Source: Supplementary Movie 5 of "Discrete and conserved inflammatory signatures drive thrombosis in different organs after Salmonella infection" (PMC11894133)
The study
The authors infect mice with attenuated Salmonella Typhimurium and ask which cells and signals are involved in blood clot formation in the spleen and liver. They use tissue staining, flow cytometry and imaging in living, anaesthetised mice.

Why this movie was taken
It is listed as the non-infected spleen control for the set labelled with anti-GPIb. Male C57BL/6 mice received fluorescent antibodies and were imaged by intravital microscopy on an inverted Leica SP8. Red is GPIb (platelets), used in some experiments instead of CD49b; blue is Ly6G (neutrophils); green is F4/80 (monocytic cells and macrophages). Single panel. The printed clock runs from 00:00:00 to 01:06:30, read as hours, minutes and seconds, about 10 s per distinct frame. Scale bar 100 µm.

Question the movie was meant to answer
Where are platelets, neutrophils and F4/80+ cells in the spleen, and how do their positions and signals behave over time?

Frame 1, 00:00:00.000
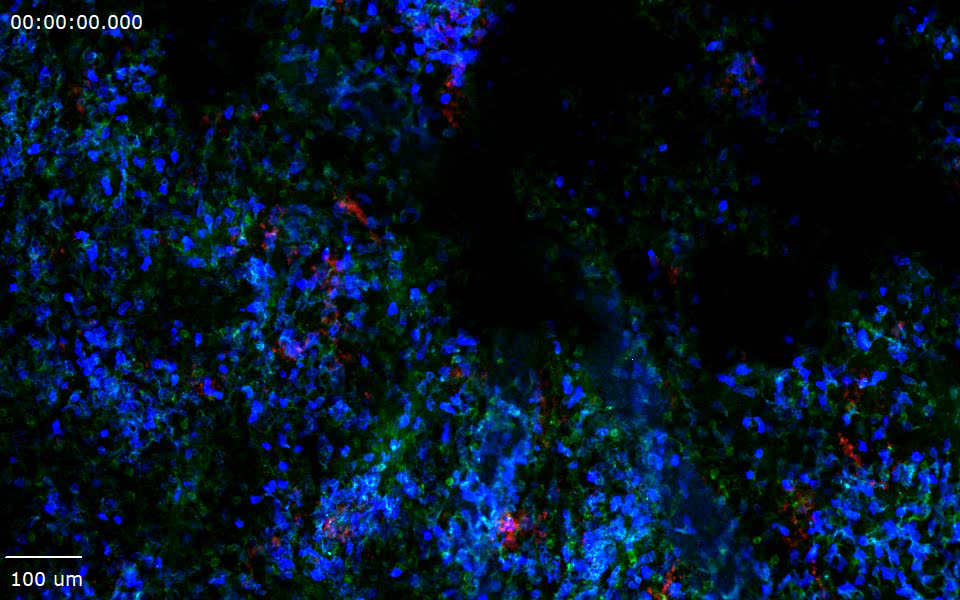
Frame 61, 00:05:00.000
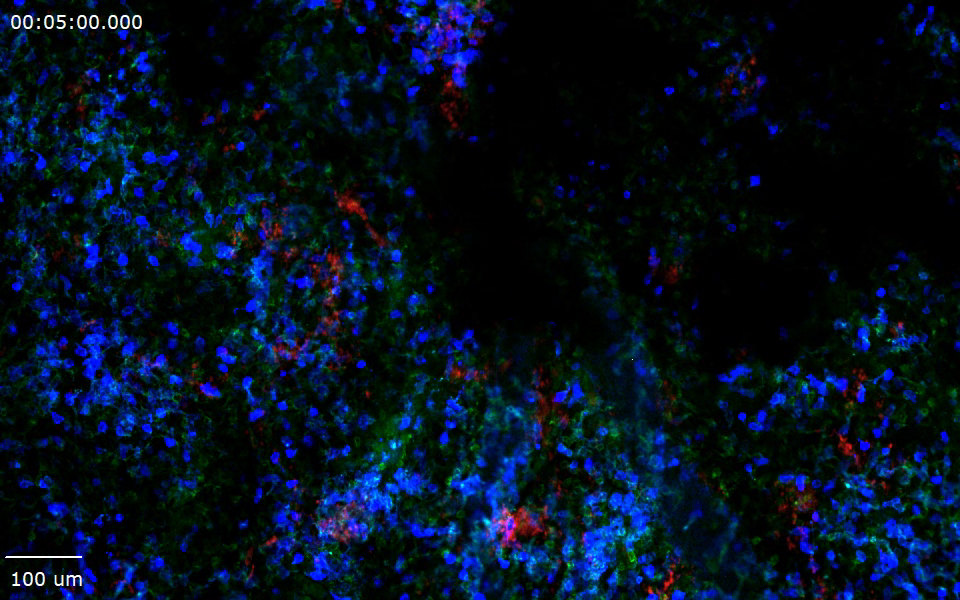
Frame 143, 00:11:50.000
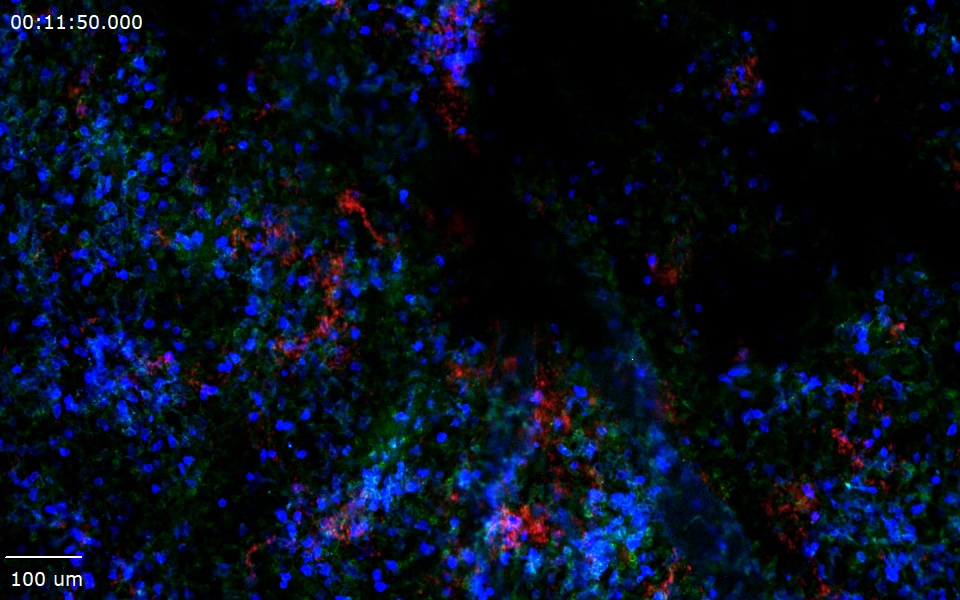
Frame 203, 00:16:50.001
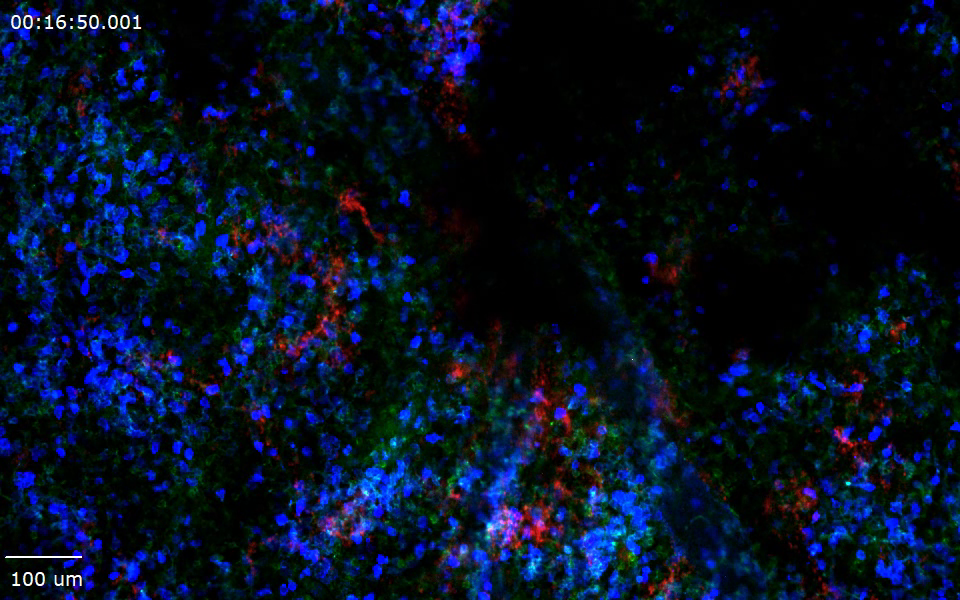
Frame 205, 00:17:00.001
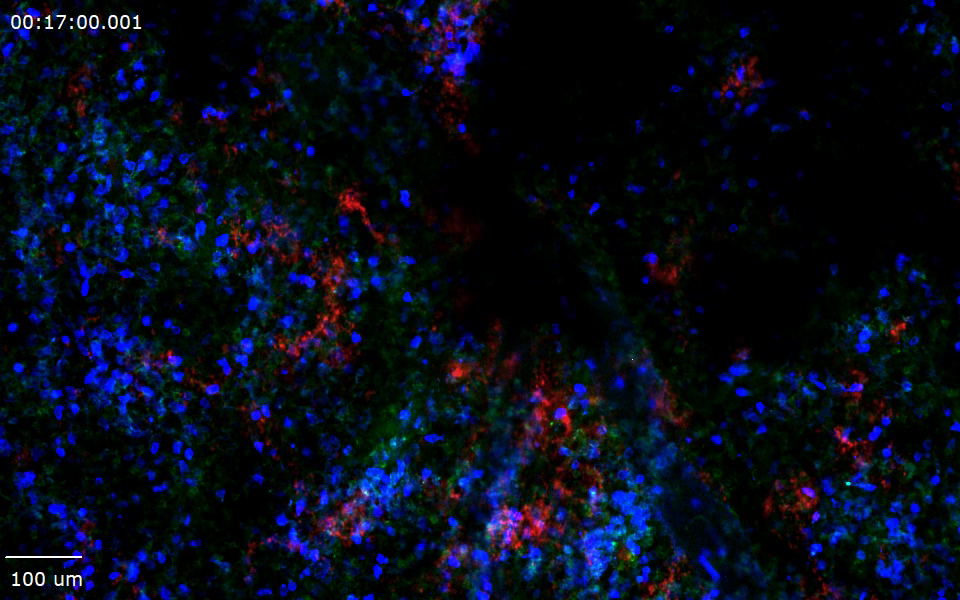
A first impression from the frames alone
GPIb+ area grows about tenfold in a spleen listed as non-infected, then levels off. Seen: the notes measure GPIb+ area at about 0.7% of the field at the start, 2.4% near 17 min, 5.1% at 38:30 and 7% at the end, slowing after about 51 min. Ly6G and F4/80 fade overall, so a general brightness rise does not explain it. The abrupt focal jumps alter the mesh far more than GPIb, so slow drift explains little. Established: the spleen pools platelets, and some anti-GPIb antibodies activate platelets. Inference: progressive pooling, retention caused by imaging or by the antibody, or continued labelling. If the mouse is non-infected, GPIb gain alone cannot be read as infection-induced clotting.

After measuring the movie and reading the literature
Platelet signal spreads in a spleen listed uninfected
In one 66-minute film of a living mouse spleen listed as uninfected, platelet label spread to new places, about fourfold by 28 minutes in frames of similar brightness and ninefold in raw area, so spreading platelet signal in such films is not by itself a sign of infection-driven clotting.

The test that would settle the cause, an uninfected spleen with a second platelet label filmed for an hour, does not exist in this paper. The only uninfected CD49b spleen movie lasts 16 s. What follows rests on one uninfected animal.

The spleen stores platelets, so build-up there may be normal. In this movie the red GPIb area rises from 1.3% to 11.8% in 66 min while F4/80 and Ly6G fade; 97 of 120 blocks more than double and 6 fall.

The first reader's dismissal of focus is wrong. At 17-18 min the mesh brightens sharply and red area drops from 4.0% to 0.8%, below its starting value. Correcting all frames for this link leaves about threefold gain and no clear growth in the second half, although fading of F4/80 makes that correction too strong. The safer evidence is matched F4/80 brightness: 5 of 5 later matched frames exceed the start, reaching about fourfold at 28 min. No matched frame exists later, so the ninefold figure and the time of levelling are not secure.

Brightening of existing platelets does not explain everything. At near-matched brightness, 29 min, initially bright areas are up 1.3-fold and initially dark areas about eightfold. Spots rise from 128 to 613 and 91 to 342 with constant amplitude. A simulated gain cannot match area and spot number together, but at sixfold its spot amplitude does match, so amplitude alone proves little. Bright areas do gain 1.6-fold, and no clean stepwise arrivals were resolved.

Movie 6, same label but listed as infected, also rises. Its clusters gain 3- to 19-fold, while of two vessel patches one rises 1.9-fold and the other does not. With CD49b, one infected spleen movie rises and one is nearly flat.

My reading is that labelled platelets enter or exchange into the red pulp, with focus and labelling adding to the raw number. Whether this is plain pooling or is provoked by anaesthesia, exposure, light or antibody is untested. Clotting was not measured in this movie; in the paper's other uninfected spleens thrombin stayed low in 4 of 4 mice (Fig. 8F).

The paper does not plot platelet area against time in Fig. 2 or 8, gives no GPIb timing and describes 5-10 min videos. Splenic platelet storage is known, as is caution about anti-GPIbβ. What remains is a caution: spreading platelet signal occurs in the listed uninfected control.

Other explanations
1. Focus drift, deepening or excitation change, main cause 0.17. For: red and green move oppositely at jumps; red at 18.2 min is below start; adjusted trace is flat late; both patterns decorrelate. Against: x4 at matched green by 28 min, although matched brightness does not prove a matched plane.
2. Brighter labelling of platelets already present, main cause 0.12. For: bright areas rise x1.2 in 3 min and x1.6 in all; one Movie 6 vessel-lumen patch rises about x1.9 by about 25 min. Against: a second lumen patch does not brighten (mean 32.9 to 21.1, median 15.3 to about 19 and back); clusters there rise x3, x7 and x19. Simulated gain of x2-3 raises spot p90 from 60 to 81-87, unlike the movie; but at x6 p90 is 58, close to the real 53, so spot amplitude alone does not exclude very high gain. At x6 the smoothed area is 7.6% versus 13.0% and spot number 1663 versus 613, which does count against it.
Labelled platelets replacing an unlabelled pool cannot be told from net filling.
3. Channel bleed-through, under 0.03: both other channels fall; red-green correlation 0.17-0.29, red-blue 0.06-0.10.
4. Clotting in a wrongly listed animal, 0.04: the legend says non-infected; no fibrin or thrombin was imaged here. The paper's separate uninfected spleens have thrombin below about 2% of field in 4 of 4 mice (Fig. 8F).

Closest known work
Nearest opened: PMC6927931, fixed rat spleen: spleen stores about one third of platelets; single platelets in controls, aggregates after LPS. Same: platelets held in spleen. Differs: no time-lapse, rat, LPS.
PMC3176312 (opened): anti-CD49b intravital imaging; says anti-GPIbβ blocks von Willebrand factor binding and possibly Mac-1. Same: method and caution. Differs: no spleen build-up curve in the passages read.
PMC4518313 (opened): anti-GPIbα activates platelets and drives liver clearance. Differs: other antibodies and target subunit.
PMC8970674 (search abstract only): sepsis-driven platelet production in spleen.
Left as new: one hour-long record of spreading GPIb signal in one spleen listed as uninfected. Splenic platelet exchange over tens of minutes is established knowledge, not checked here.

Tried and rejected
Uniform gain as sole cause: area and spot number do not fit together, with the p90 caveat at x6. Bleed-through. Lateral drift: at most 1.4 px. Green regression: x3.1, flat late, probably over-corrects. Texture turnover: uninformative. Stepwise single-spot arrival: not found. Vessel-lumen label test in Movie 6: two patches disagree. Movie 1 as uninfected CD49b control: 16 s only.

